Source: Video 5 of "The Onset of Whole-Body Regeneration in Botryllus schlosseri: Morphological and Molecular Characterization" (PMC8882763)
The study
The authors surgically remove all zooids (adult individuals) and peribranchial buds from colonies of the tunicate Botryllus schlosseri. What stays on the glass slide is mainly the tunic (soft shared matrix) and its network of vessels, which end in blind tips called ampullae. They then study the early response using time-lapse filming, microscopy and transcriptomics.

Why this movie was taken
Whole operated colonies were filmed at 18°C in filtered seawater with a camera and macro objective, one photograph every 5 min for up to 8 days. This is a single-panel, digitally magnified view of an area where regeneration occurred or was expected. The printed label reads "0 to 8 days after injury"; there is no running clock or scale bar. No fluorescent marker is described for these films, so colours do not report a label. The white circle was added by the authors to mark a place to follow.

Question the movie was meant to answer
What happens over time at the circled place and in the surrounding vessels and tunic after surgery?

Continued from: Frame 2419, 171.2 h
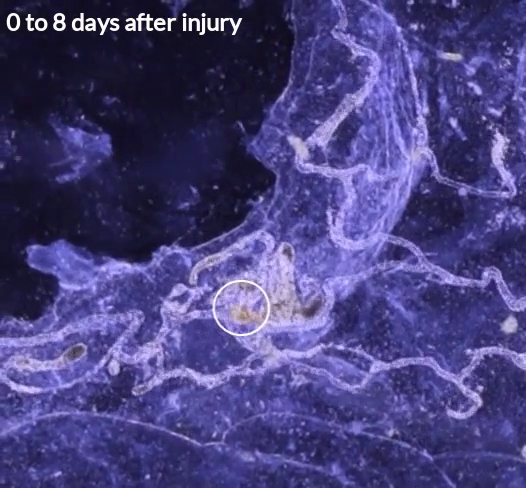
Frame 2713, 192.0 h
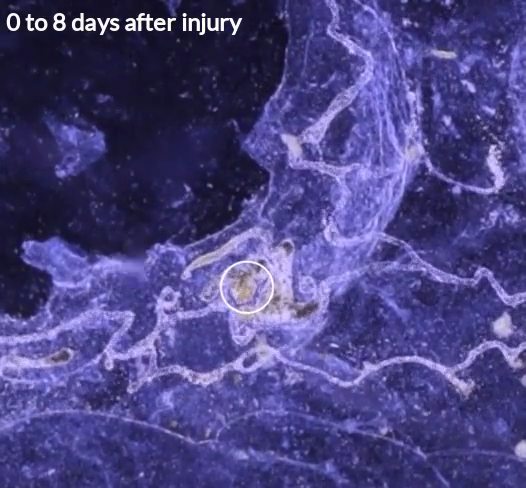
The circled tissue becomes better defined while the network around it keeps shrinking. Its yellowish-brown patch spreads into a broader mass by about 181 to 185 h and sits inside a rounded body beside a curved, clear band. The body also shifts toward the wound edge by more than the preparation's drift, while the dark pigment at the vessel bend stays in place. Pigmented cells around a folding epithelium could look like this, which revives the bud reading. Yet the body ends about three quarters as wide as when it finished swelling near 33 h, and a small, pigmented remnant is also what a bud undergoing resorption looks like in *B. schlosseri* (PMC8675491). Curled vessels around trapped blood cells remain possible too. The movie ends without a recognizable heart, siphon or zooid.

Pruning continues. The lower tube loses its hook by about 181 h, and the two parallel channels below the circled site become one by 185 to 188 h, probably through closure and resorption. The cross-vessel below the upper ampulla thins and frays. A blind lobe becomes clear just below the circled body, and yellowish contents return to the wound-edge vessel, so local remodelling and blood-cell redistribution probably persist.

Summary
With zooids and their hearts removed, the remnant relies on contractile vessel epithelium, blood cells and anchoring tunic. Over 8 days it was rebuilt from wide vessels with plump ampullae into a sparse network of slender tubes. Cut vessels withdrew within 2.5 h, and ampullae gathered into clusters by about 25 h while the tunic edge barely moved, so epithelium probably shortened and slid through the matrix. From 44 to 73 h chambers exchanged pigmented cells and repeatedly packed and reopened. Most ampullae then thinned into tubes by 97 to 146 h, many tubes lost granular contents around 164 to 171 h, and branches regressed until 192 h.

The circled body was present from the start as a small pale spot at the cut edge. It travelled about one ampulla length by 12 h, met a free vessel tip between 21 and 28 h, and swelled between 29 and 33 h. It looked lobed at 114 to 121 h and ended smaller than it was at 33 h, holding yellowish-brown pigment. Throughout, loose scraps moved passively during disturbances, while vessel-bearing tunic stayed anchored.

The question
The movie answers this partly. It clearly shows the surrounding response: vessels retract, ampullae cluster (25.5 h), chambers reorganize (72.6 h), and a thin, pruned network remains (145.7 and 192.0 h). The torn tunic edge never closes over the emptied site.

At the circle, a body outside the vessels moves inward, meets a vessel and swells. That fits leftover bud tissue joining the circulation, the source that one study found for every new zooid in operated *B. schlosseri* (PMC8675491). A blood-filled ampulla or curled vessel could look similar. In two companion films of this study, circled bodies also start as small spots at the cut edge, but they become densely pigmented, lobed and steadily larger until day 8. Here growth stops after about 33 h and no layered bud, beating heart, siphon or zooid is recognizable. Delayed, arrested or regressing development is therefore at least as likely as regeneration. Continuity between about 95 and 120 h depends on the authors' circle, which passes from a pigmented vessel bend to the pale tissue beside it.

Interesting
1. Two pigment populations lie side by side from about 99 h, one in a vessel bend and one in the pale circled tissue, through disturbances and widespread vessel clearing. They could be bud-associated pigment cells and trapped blood cells, or cells clearing a failing bud. I am confident of retention, but not of identity. Sections, cell-type markers and death stains would test this.

2. Ampullae repeatedly fill, empty, curl and uncurl, and change into tubes, as in the ring-shaped ampulla at 40 to 54 h, the upper ampulla at 64 to 73 h and the far mass opening by 85 h. Vessels may therefore act as adjustable blood reservoirs without hearts. I am fairly sure of the shape changes, less of flow. Fast imaging of labelled blood cells, with contraction inhibitors, would test this.

3. The sphere and a vessel tip come together before the swelling. The tip may grow or be drawn toward the fragment, or contraction may simply crowd them together. The meeting is clear; attraction and a shared lumen are guesses. Injecting dye into the vessels at 20 to 30 h, and placing inert beads of the same size at the cut edge, could separate these.

